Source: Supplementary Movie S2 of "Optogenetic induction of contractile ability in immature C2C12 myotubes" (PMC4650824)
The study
The authors grow multinucleated myotubes from C2C12 mouse myoblasts, some of which carry a light-gated cation channel (channelrhodopsin-green receiver, ChRGR) fused to the fluorescent protein Venus. They test whether hours of rhythmic light flashes (optical stimulation, or OS, training) affect how immature myotubes develop.

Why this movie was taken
It shows cultures that had received OS training, as the counterpart of a movie of untrained cultures. Training was done 7-10 days after the switch to differentiation medium; the standard protocol was 20 ms cyan flashes at 1 Hz for 2 h, but the movie legend does not say which protocol was used here. During the filmed test, cyan light pulses (100 ms, 1 Hz) are given through the objective. Grey is phase contrast, showing all cells; green is the overlaid Venus fluorescence, marking ChRGR-expressing cells at variable levels. Single panel, 20x objective. The methods give a camera rate of 7.5 frames/s; no clock or scale bar is printed.

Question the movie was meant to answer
How, if at all, do fluorescent and non-fluorescent myotubes in a trained culture respond to light pulses?

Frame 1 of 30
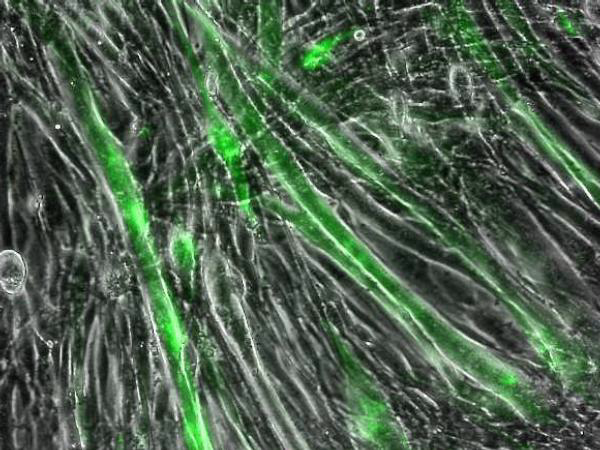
C2C12 myoblasts have fused here into a dense sheet of multinucleated myotubes, long cells lying roughly parallel, with some bundles crossing. A subset carries ChRGR-Venus at uneven levels: a few broad myotubes are bright along much of their length, others are faint, and many neighbours show no detectable Venus. Some short Venus-positive cells also lie among them, probably unfused or recently fused.

In a ChRGR myotube, cyan light should open the channel, and the inward cation current depolarises the membrane. In muscle generally, depolarisation is sensed by voltage-gated calcium channels coupled to ryanodine receptors. The sarcoplasmic reticulum then releases calcium, which lets myosin pull on actin. Shortening also needs assembled sarcomeres, which immature myotubes often lack, so channel expression alone does not guarantee a twitch. The 1 Hz pulses therefore test whether this whole chain works after training. Venus-negative myotubes act as an internal comparison: if they move, they could be dragged by attached neighbours, electrically coupled to them, contracting spontaneously, or expressing ChRGR below detection.

The myotubes look extended and intact, without obvious hypercontraction or widespread detachment. I cannot resolve striations at this scale, and one frame cannot show whether any cell is relaxed or mid-twitch. Venus reports where the channel is, not whether it is open.

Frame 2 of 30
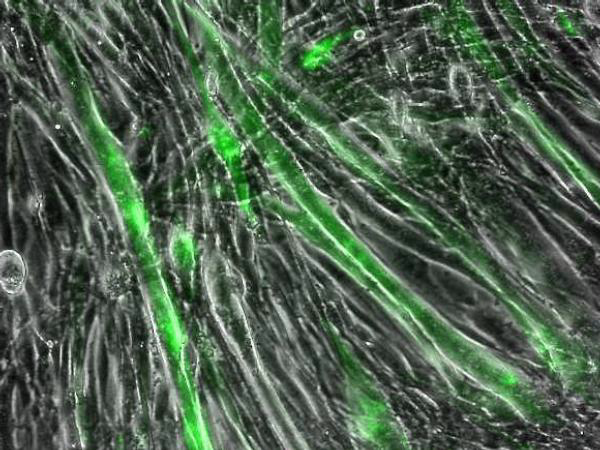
The myotubes hold their length and position over this interval, with no twitch I can separate from frame-to-frame flicker. The broad ChRGR-Venus myotubes keep the same edges and branch points, and neither the short Venus-positive cells nor the Venus-negative neighbours are pulled along or buckled.

This stillness doesn't show that the trained cells are unresponsive. If these are consecutive camera frames, they are only about 0.13 s apart, while the pulses come once a second, so both could fall in the rest between flashes. No light marker shows when the channel is being opened. Sustained force would also look still, but the smooth, extended outlines make a relaxed state more likely. This pair therefore serves as a provisional resting baseline. A real twitch should shift the phase-contrast borders along a myotube's axis and then let them return. The Venus overlay may be a fixed image, so it should not be used to judge movement.

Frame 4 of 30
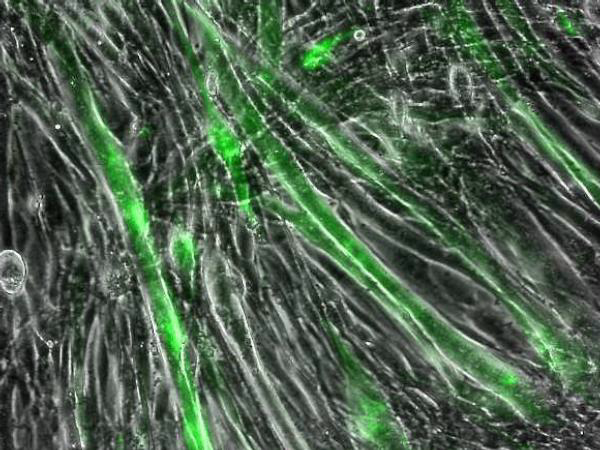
The myotubes still appear to be at rest. Over these frames neither the broad ChRGR-Venus myotubes nor the Venus-negative cells beside them show a sustained shortening or sideways pull. The bright myotube and its short Venus-positive neighbours keep the same borders and spacing, and the small differences in phase texture are no larger than flicker.

If playback preserves the camera rate, frames 1 to 4 span only about 0.4 s, less than half of the 1 s stimulation cycle. The cells may therefore not yet have received a flash. In skeletal muscle, excitation and calcium release generally take milliseconds and force follows within tens of milliseconds, so a competent myotube should move within a frame or so of a pulse. Seven to eight frames should include one full cycle, so continued stillness beyond that would begin to count against a light-evoked twitch, whereas stillness here only extends the provisional baseline.

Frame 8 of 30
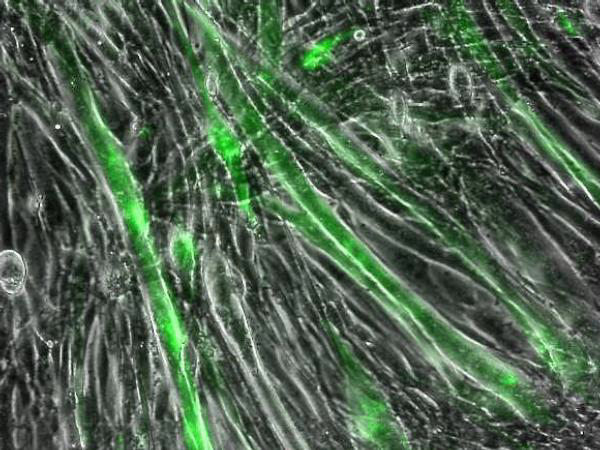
The myotubes stay at rest until the very end of this interval. The broad ChRGR-Venus myotubes keep their edges, forks and spacing, and the Venus-negative cells and crossing strands between them do not move.

In frame 8 two small things change together. The whole image brightens by about 2%, probably because stray cyan light has begun to reach the camera. In the forked ChRGR-Venus myotube, the limb of the fork and the lower trunk come very slightly closer, by about 0.3% of the distance between them, after holding constant for seven frames. This is the direction that shortening would take, but it is too small to call a twitch by itself.

At the stated camera rate, frames 1 to 8 span about 0.93 s. Seven unchanging frames therefore make a good dark baseline, without spontaneous beating in this field. If light has just arrived, channels are opening and cross-bridges have had little time to pull, so the next frame is the real test. The stillness before it says nothing against a light response.

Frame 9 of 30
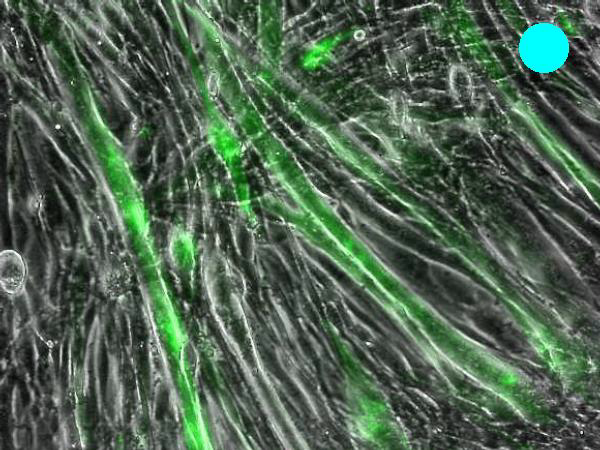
The forked ChRGR myotube is now contracting as the light marker appears. The disc is most likely an added "light on" sign, since light through the objective should reach cells across the field. The limb of the fork and the lower trunk slide toward each other along the cell axis, around a nearly still point close to the branch. The distance between them falls by about 4% from its length before the flash. This convergence is what active shortening produces; a stage or focus shift would move every cell together. The Venus overlay stays fixed, so the shortening shows only in phase contrast.

The slight brightening just before suggests that the pulse began late in the previous frame, which gave force time to develop. Light has probably opened ChRGR, and depolarisation has released calcium for myosin to pull on actin, though none of these steps is reported here. In other C2C12 myotubes, channelrhodopsin stimulation raises calcium through the whole cell in under 25 ms (PMC5593883), fast enough for this response.

The stretch above the fork and the other long bright myotube also shift, but much less. Adjacent Venus-negative cells barely move.

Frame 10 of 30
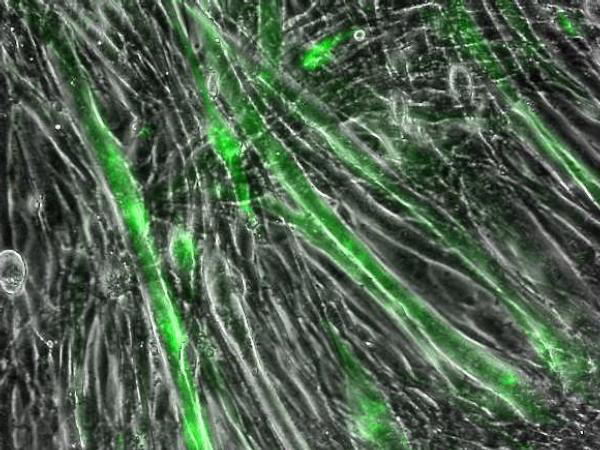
The forked ChRGR myotube reaches its strongest shortening of this twitch, although the light marker has gone. Its fork limb and lower trunk are now about 5% closer than before the flash. ChRGR has fast off kinetics (PMC2944835), so the channels have probably closed; the contraction outlasts them because calcium and attached cross-bridges take longer to clear.

The shortening is uneven. Displacement is greatest on the fork limb's side of the bright axial border, where Venus is fainter, and smaller in the brighter half of the trunk. The other long bright myotube moves only about a tenth as much, although parts of it may be pulling weakly. Venus brightness therefore does not predict force here, perhaps because sarcomere assembly or attachment differs between cells.

Venus-negative neighbours move by less than a twentieth of the main shift, and those farther away do not move at all. Passive drag from the contracting cell is enough to explain this, so there is no sign that excitation has spread to contract them.

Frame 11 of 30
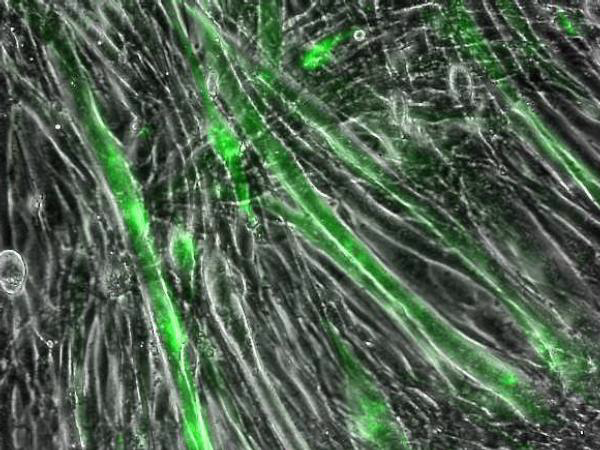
The forked ChRGR myotube has begun to relax but remains clearly contracted, with its fork limb and lower trunk still about 4.3% closer than before the flash. Both ends have started sliding back toward their starting places.

Relaxation differs between places. The stretch of Venus-positive muscle above the fork, and the upper part of the other long bright myotube, have already lost most of their smaller shifts. The lower end of that second myotube has not yet returned. Cells or regions with slower calcium reuptake, slower cross-bridge detachment or stiffer surroundings could differ in this way; the frames cannot say which.

If the camera rate holds, this is about 0.27 s after the marker. Any opened channels should be closed, so the remaining shortening probably reflects calcium and cross-bridges that are still active rather than continuing photocurrent. Venus-negative neighbours remain only slightly displaced, with no delayed twitch of their own.

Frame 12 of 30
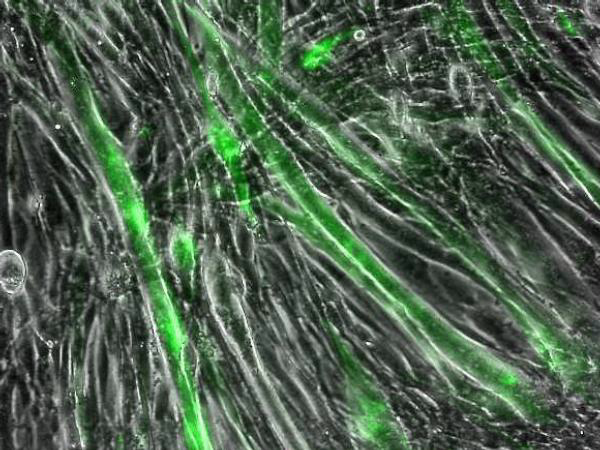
The forked ChRGR myotube is still holding most of its contraction, about 4% shorter between fork limb and lower trunk than before the flash. It has lengthened only slightly since the previous frame. The other long bright myotube and the stretch above the fork are almost back at rest.

At the stated camera rate this is about 0.4 s after the marker. A 100 ms pulse has thus given a twitch that lasts several times longer than the light. Slow relaxation is common in immature muscle, where SERCA capacity and sarcoplasmic reticulum are still developing, and it is a likely explanation here, though calcium is not reported. Elastic attachments also pull the cell back out, so the return depends on them as well.

Venus-negative neighbours show no late contraction of their own, which argues against excitation spreading slowly to them.

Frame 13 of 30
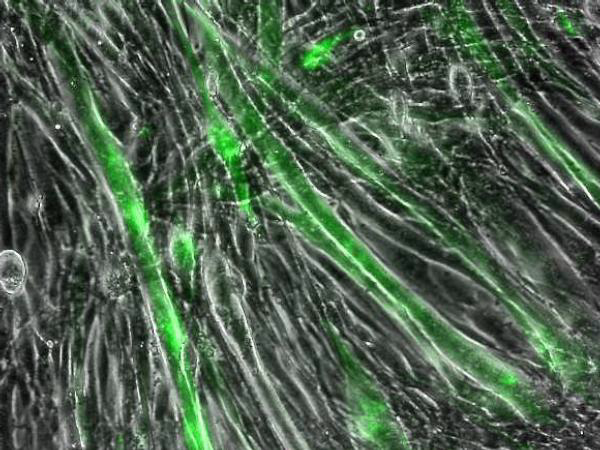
The forked ChRGR myotube now lengthens quickly. The shortening between its fork limb and lower trunk falls from about 4% to under 2%, so more than half of the remaining contraction is lost in one frame. Both ends slide outward from the branch, the reverse of the movement at the flash.

At about 0.53 s after the marker, if the camera rate holds, calcium has probably fallen low enough for cross-bridges to detach faster than they re-form. SERCA pumps returning calcium to the sarcoplasmic reticulum are the likely cause, and stretched attachments and neighbours supply the pull that restores length. The movie reports only the lengthening.

This return shows that the cell made a twitch, not a contracture. The other long bright myotube and the Venus-negative cells are already at rest, and none starts a contraction of its own.

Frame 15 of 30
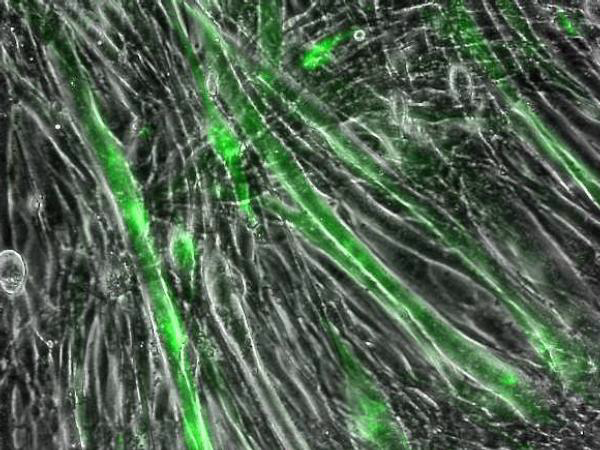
The forked ChRGR myotube finishes relaxing and settles. The distance between its fork limb and lower trunk comes back to within about 1% of its value before the flash. That last 1% is not recovered in this interval, although surrounding cells have returned to place. It could be residual cross-bridge tension or slow viscoelastic recoil of the cell and its attachments.

If the camera rate holds, this is about 0.8 s after the marker. One 100 ms pulse therefore gives a full cycle of contraction and near-complete relaxation within the 1 s interval, so the cell should be able to follow 1 Hz with separate twitches.

The other long bright myotube, the short Venus-positive cells and the Venus-negative neighbours are still, with no spontaneous twitching. Any new abrupt convergence at the next flash, due in a frame or so, could be linked to light with confidence.

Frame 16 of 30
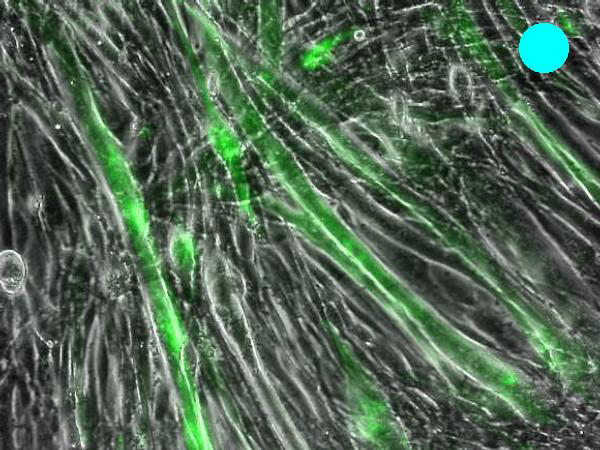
The forked ChRGR myotube starts a second contraction as the second marked pulse arrives. Its fork limb and lower trunk again converge around the branch, bringing them about 3.5% closer than before any light, or some 2.6% beyond the relaxed state just before. The same stretches move in the same directions, so this is the same contractile unit being recruited again.

The marker returns seven frames after its first appearance, about 0.93 s at the stated camera rate. The first flash seemed to begin late in the frame before its marker, so the true interval is probably nearer 7.5 frames, or 1 s, as expected for 1 Hz. This image appears to catch an earlier stage of the twitch, while force is still rising.

The stretch above the fork and parts of the other long bright myotube shift slightly too. Venus-negative neighbours beside the contracting cell move very little, as passive drag would produce. A second response so tightly tied to light makes coincidence with spontaneous beating unlikely.

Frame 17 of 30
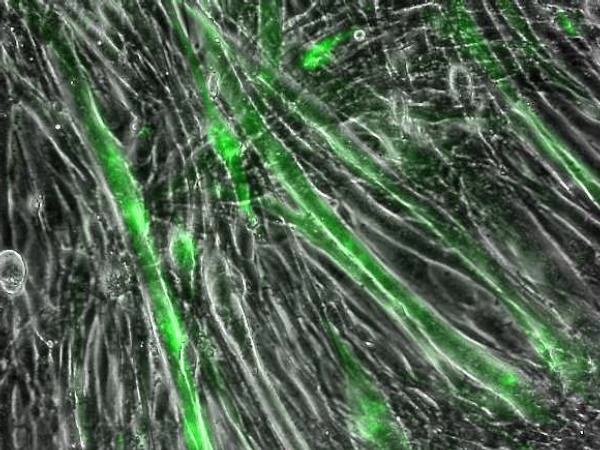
The forked ChRGR myotube is strongly contracted after the second pulse, with the light marker already gone. Its fork limb and lower trunk are about 5.4% closer than before any light, close to the first peak of about 5%. The pattern of movement is also nearly the same: both ends draw toward the branch, most strongly on the fork limb's side of the bright axial border.

Two pulses have therefore produced two twitches of similar size in the same cell. This implies that channel, depolarisation, calcium release and myosin-driven force are all working there, although only the shortening is visible. The slightly smaller remaining length may come from the second twitch starting with the cell about 1% short; there is no clear build-up of strength.

The other long bright myotube and the stretch above the fork shift by a small fraction of this. The short Venus-positive cells hardly move. Venus-negative neighbours are displaced only slightly beside the contracting cell, so carrying Venus seems necessary for a clear response in this field but not enough for a strong one.

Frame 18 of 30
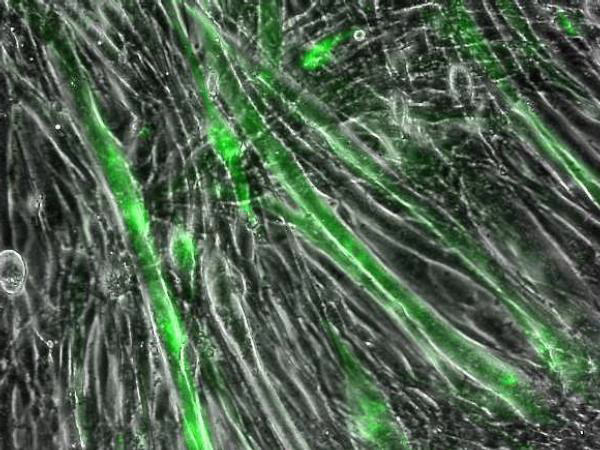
The forked ChRGR myotube holds its peak shortening about 0.27 s after the second marker, still about 5.4% shorter between fork limb and lower trunk than before any light. The contraction has now outlasted the flash, which fits a twitch sustained by calcium and cross-bridges after the channels have closed.

The stretch above the fork has already lost most of its small shift, and the upper part of the other long bright myotube is on its way back. This repeats the order seen after the first flash, when these places also relaxed before the forked cell. A consistent difference between regions points to a property of the cells or their attachments rather than to chance.

Pulses a second apart leave room for relaxation, so these are separate twitches rather than fused force. Venus-negative neighbours are only slightly displaced beside the contracting cell and start no movement of their own.

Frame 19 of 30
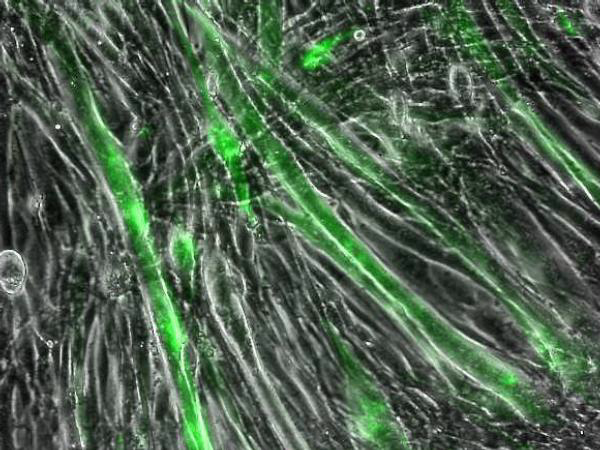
The forked ChRGR myotube appears partly relaxed about 0.4 s after the second marker, with its fork limb and lower trunk still about 4.3% closer than before any light. It has lengthened from its peak but remains clearly contracted, in line with the slow relaxation after the first flash.

This image needs care. Over most of the field it is an exact repeat of the one taken about 0.27 s after the first marker, so it cannot count as independent evidence for this stage. The amount of shortening does lie below the peak just before, so a gradual start to relaxation is plausible. Only the cells at the far upper end of the field are newly recorded, and they are almost back at rest.

How fast calcium is being cleared therefore cannot be read from this frame alone. It gives no sign of a contraction in Venus-negative cells.

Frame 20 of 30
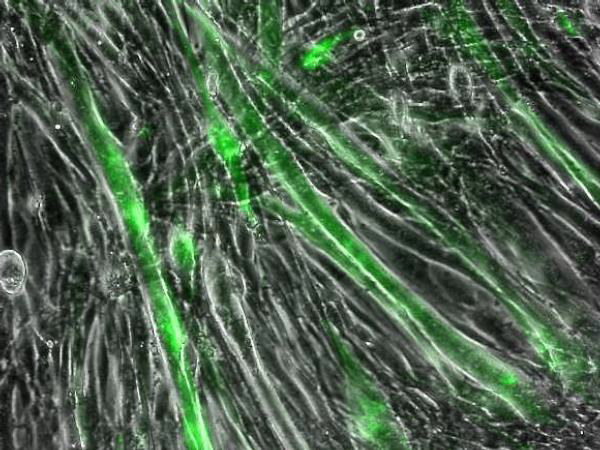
The forked ChRGR myotube is lengthening again about 0.53 s after the second marker. The shortening between its fork limb and lower trunk is now about 2%, down from a peak of about 5.4%. The two ends move outward from the branch, as they did at the same stage of the first twitch, when the cell was also just under 2% short.

The matching timing suggests that relaxation is a reproducible property of this myotube. Calcium reuptake and cross-bridge detachment are the probable steps that set it, with elastic attachments pulling the cell back to length. A second pulse has not visibly slowed the process, so there is no sign of calcium accumulating over these two twitches.

The upper part of the other long bright myotube is back at rest. Its lower end and the cells beside the forked myotube show only small displacements that are still fading. Venus-negative neighbours begin no contraction of their own.

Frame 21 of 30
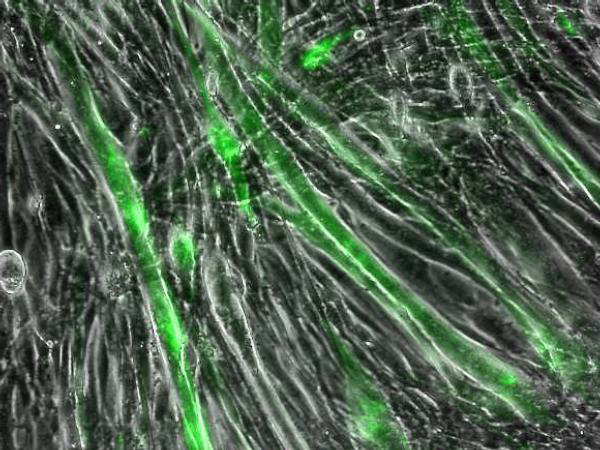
The forked ChRGR myotube is in the last, slow part of its relaxation, about 0.67 s after the second marker. Its fork limb and lower trunk are now about 1.4% closer than before any light, and still edging apart. The rapid lengthening has given way to slow recovery, as after the first flash. Cross-bridges have probably mostly detached, leaving elastic recoil of the cell and its attachments to finish the return.

The other long bright myotube, the short Venus-positive cells and the Venus-negative neighbours are still, and none twitches spontaneously. At 1 Hz the next pulse should arrive near frame 23 or 24. By then the cell should be close to the relaxed length from which it began its second twitch, so a third response would not be confused with unfinished relaxation.

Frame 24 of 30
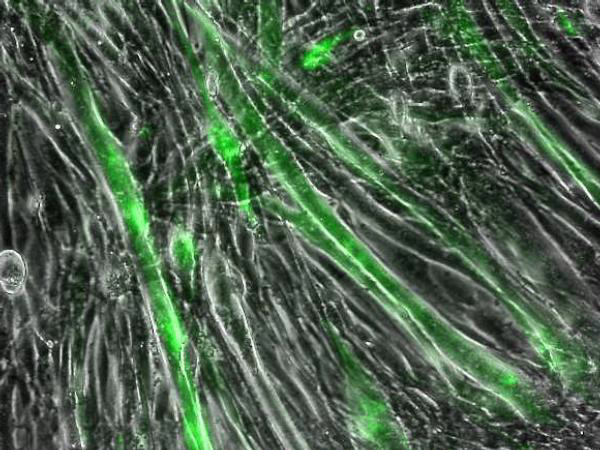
The forked ChRGR myotube has settled at its relaxed length about 1.07 s after the second marker, and no third twitch begins. Its fork limb and lower trunk remain about 1% closer than before any light, the same as just before the second flash. The second twitch therefore added no lasting shortening beyond what the first one left.

At 7.5 frames/s, a 1 Hz cycle spans 7.5 frames, so a third pulse was due at about this point. No marker appears, and the image does not brighten as it did at both earlier flashes. The simplest reading is that no light has been given yet. Stillness now is not a failed response: it is the behaviour expected of a cell that contracts only when lit.

The Venus-negative cells and the other long bright myotube are also still, and nothing beats spontaneously.

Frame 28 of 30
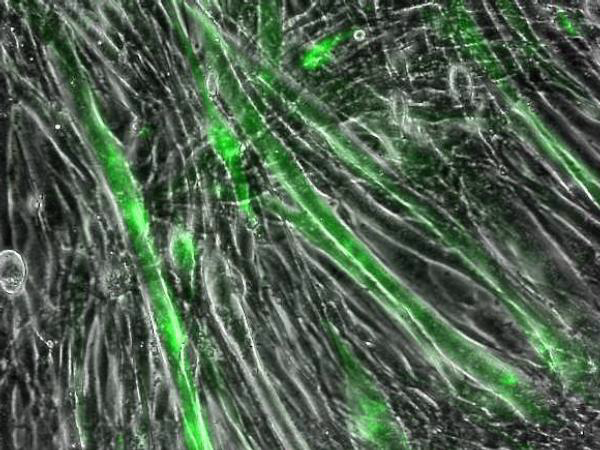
The myotubes are quiet through this interval, and the forked ChRGR myotube stays at its relaxed length. No light marker has appeared since frame 16, about 1.6 s at the stated camera rate, and the image never brightens as it did with both earlier flashes. A third pulse has therefore probably not been given.

This makes a useful light-off control. The cell that shortened by about 5% after each of two pulses now makes no movement over a full stimulation period without one. Its earlier contractions are hard to explain as a spontaneous rhythm that happened to match the light.

The small remaining offset, just under 1% shorter than before any light, is stable. Slow recoil of attachments or a slight lasting tension could explain it; neither is reported. The other long bright myotube and the Venus-negative cells also stay still.

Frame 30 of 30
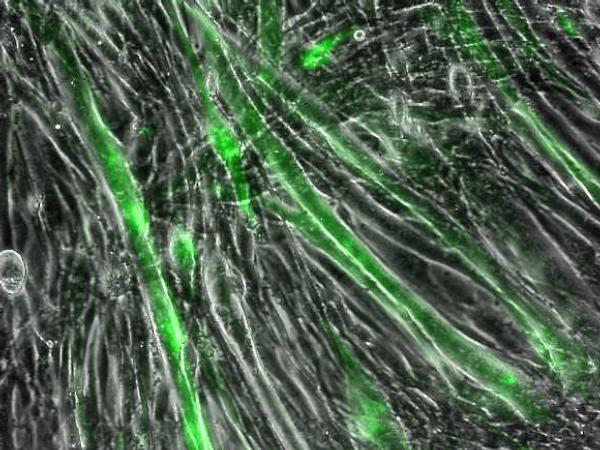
The myotubes end the sequence relaxed and quiet. The forked ChRGR myotube keeps its relaxed length, still just under 1% shorter than before the first flash, and no light marker appears. The strands crossing near it are also still, as are the other long bright myotube and the Venus-negative cells.

Overall, the forked ChRGR myotube twitched after each of two marked pulses, relaxed nearly fully in between, and stayed quiet when no light came. Parts of the Venus-positive cells nearby, including the other long bright myotube, made much smaller movements in time with the light, which may be weak twitches or drag. No Venus-negative cell made a clear contraction of its own. Because a strongly contracting cell lay beside them, their near stillness argues against contraction spreading readily to these neighbours, although subthreshold coupling and tension without shortening would not be seen.

The response shows that at least one myotube in this trained culture couples light to shortening. It does not by itself show that training caused this.

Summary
C2C12 myoblasts have fused into a dense sheet of myotubes, of which a subset carries ChRGR-Venus. In these cells, light should open the channel and depolarise the membrane. Calcium release would then let myosin shorten the cell; only the shortening is visible here.

At the stated 7.5 frames/s, the 30 frames span about 3.9 s. The myotubes were quiet for the first 0.9 s. Light markers appeared at frames 9 and 16, and slight image brightening at frames 8-9 and 16 fits pulses 1 s apart. After each, the forked Venus-positive myotube twitched: its fork limb and lower trunk drew together around the branch by about 5%. Shortening was under way in the marker frame, peaked within one or two frames, outlasted the light, and fell sharply 0.4-0.53 s after the marker. The cell relaxed to within 1% of its first length and did so again after the second pulse. No third marker or brightening followed, and the cells stayed still. Most of frame 19 repeats frame 11, so relaxation at that stage is less certain.

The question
Fluorescent myotubes can respond, but unequally. The forked myotube contracted clearly with both pulses and not without light. The other long bright myotube and the Venus-positive stretch above the fork made movements several times smaller, in time with the light, which may be weak twitches or drag. Short Venus-positive cells hardly moved. Non-fluorescent myotubes showed no clear contraction of their own; those beside the forked cell shifted by less than a twentieth of its movement, as passive drag would do. In the untrained counterpart movie, which has two similar marked flashes, no comparable twitch occurs: the largest shift after a flash is less than a tenth of that here. This fits a training benefit, and later work from the same group says that patterned light in ChRGR-expressing C2C12 cells accelerated sarcomere assembly, depending on calcium (PMC6107701). One field per condition and two pulses cannot establish it, and sarcomeres are not resolved here.

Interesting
1. Venus brightness does not predict contraction. The strongest movement is on the fork limb's fainter side of the axial border, while a long, very bright myotube hardly shortens. Sarcomere assembly or attachment may limit force more than channel amount does. My confidence is high for the mismatch and low for its cause. Measuring photocurrent, calcium with a red-shifted indicator, and α-actinin striations in the same cells would test it.

2. The forked myotube relaxes later than the Venus-positive stretch above it and the upper part of the other bright myotube, after both pulses. Slower calcium reuptake or different elastic loading could explain this. Confidence is moderate, since sampling is coarse and one frame is a partial repeat. Faster imaging with calcium recording, with and without partial SERCA inhibition, would separate them.

3. The forked myotube starts its second twitch about 1% shorter than its first length, and the offset lasts to the end without growing. Residual tension or viscoelastic slack in its attachments are guesses. Longer pulse trains, traction-force imaging and myosin inhibition would show whether the offset is active.

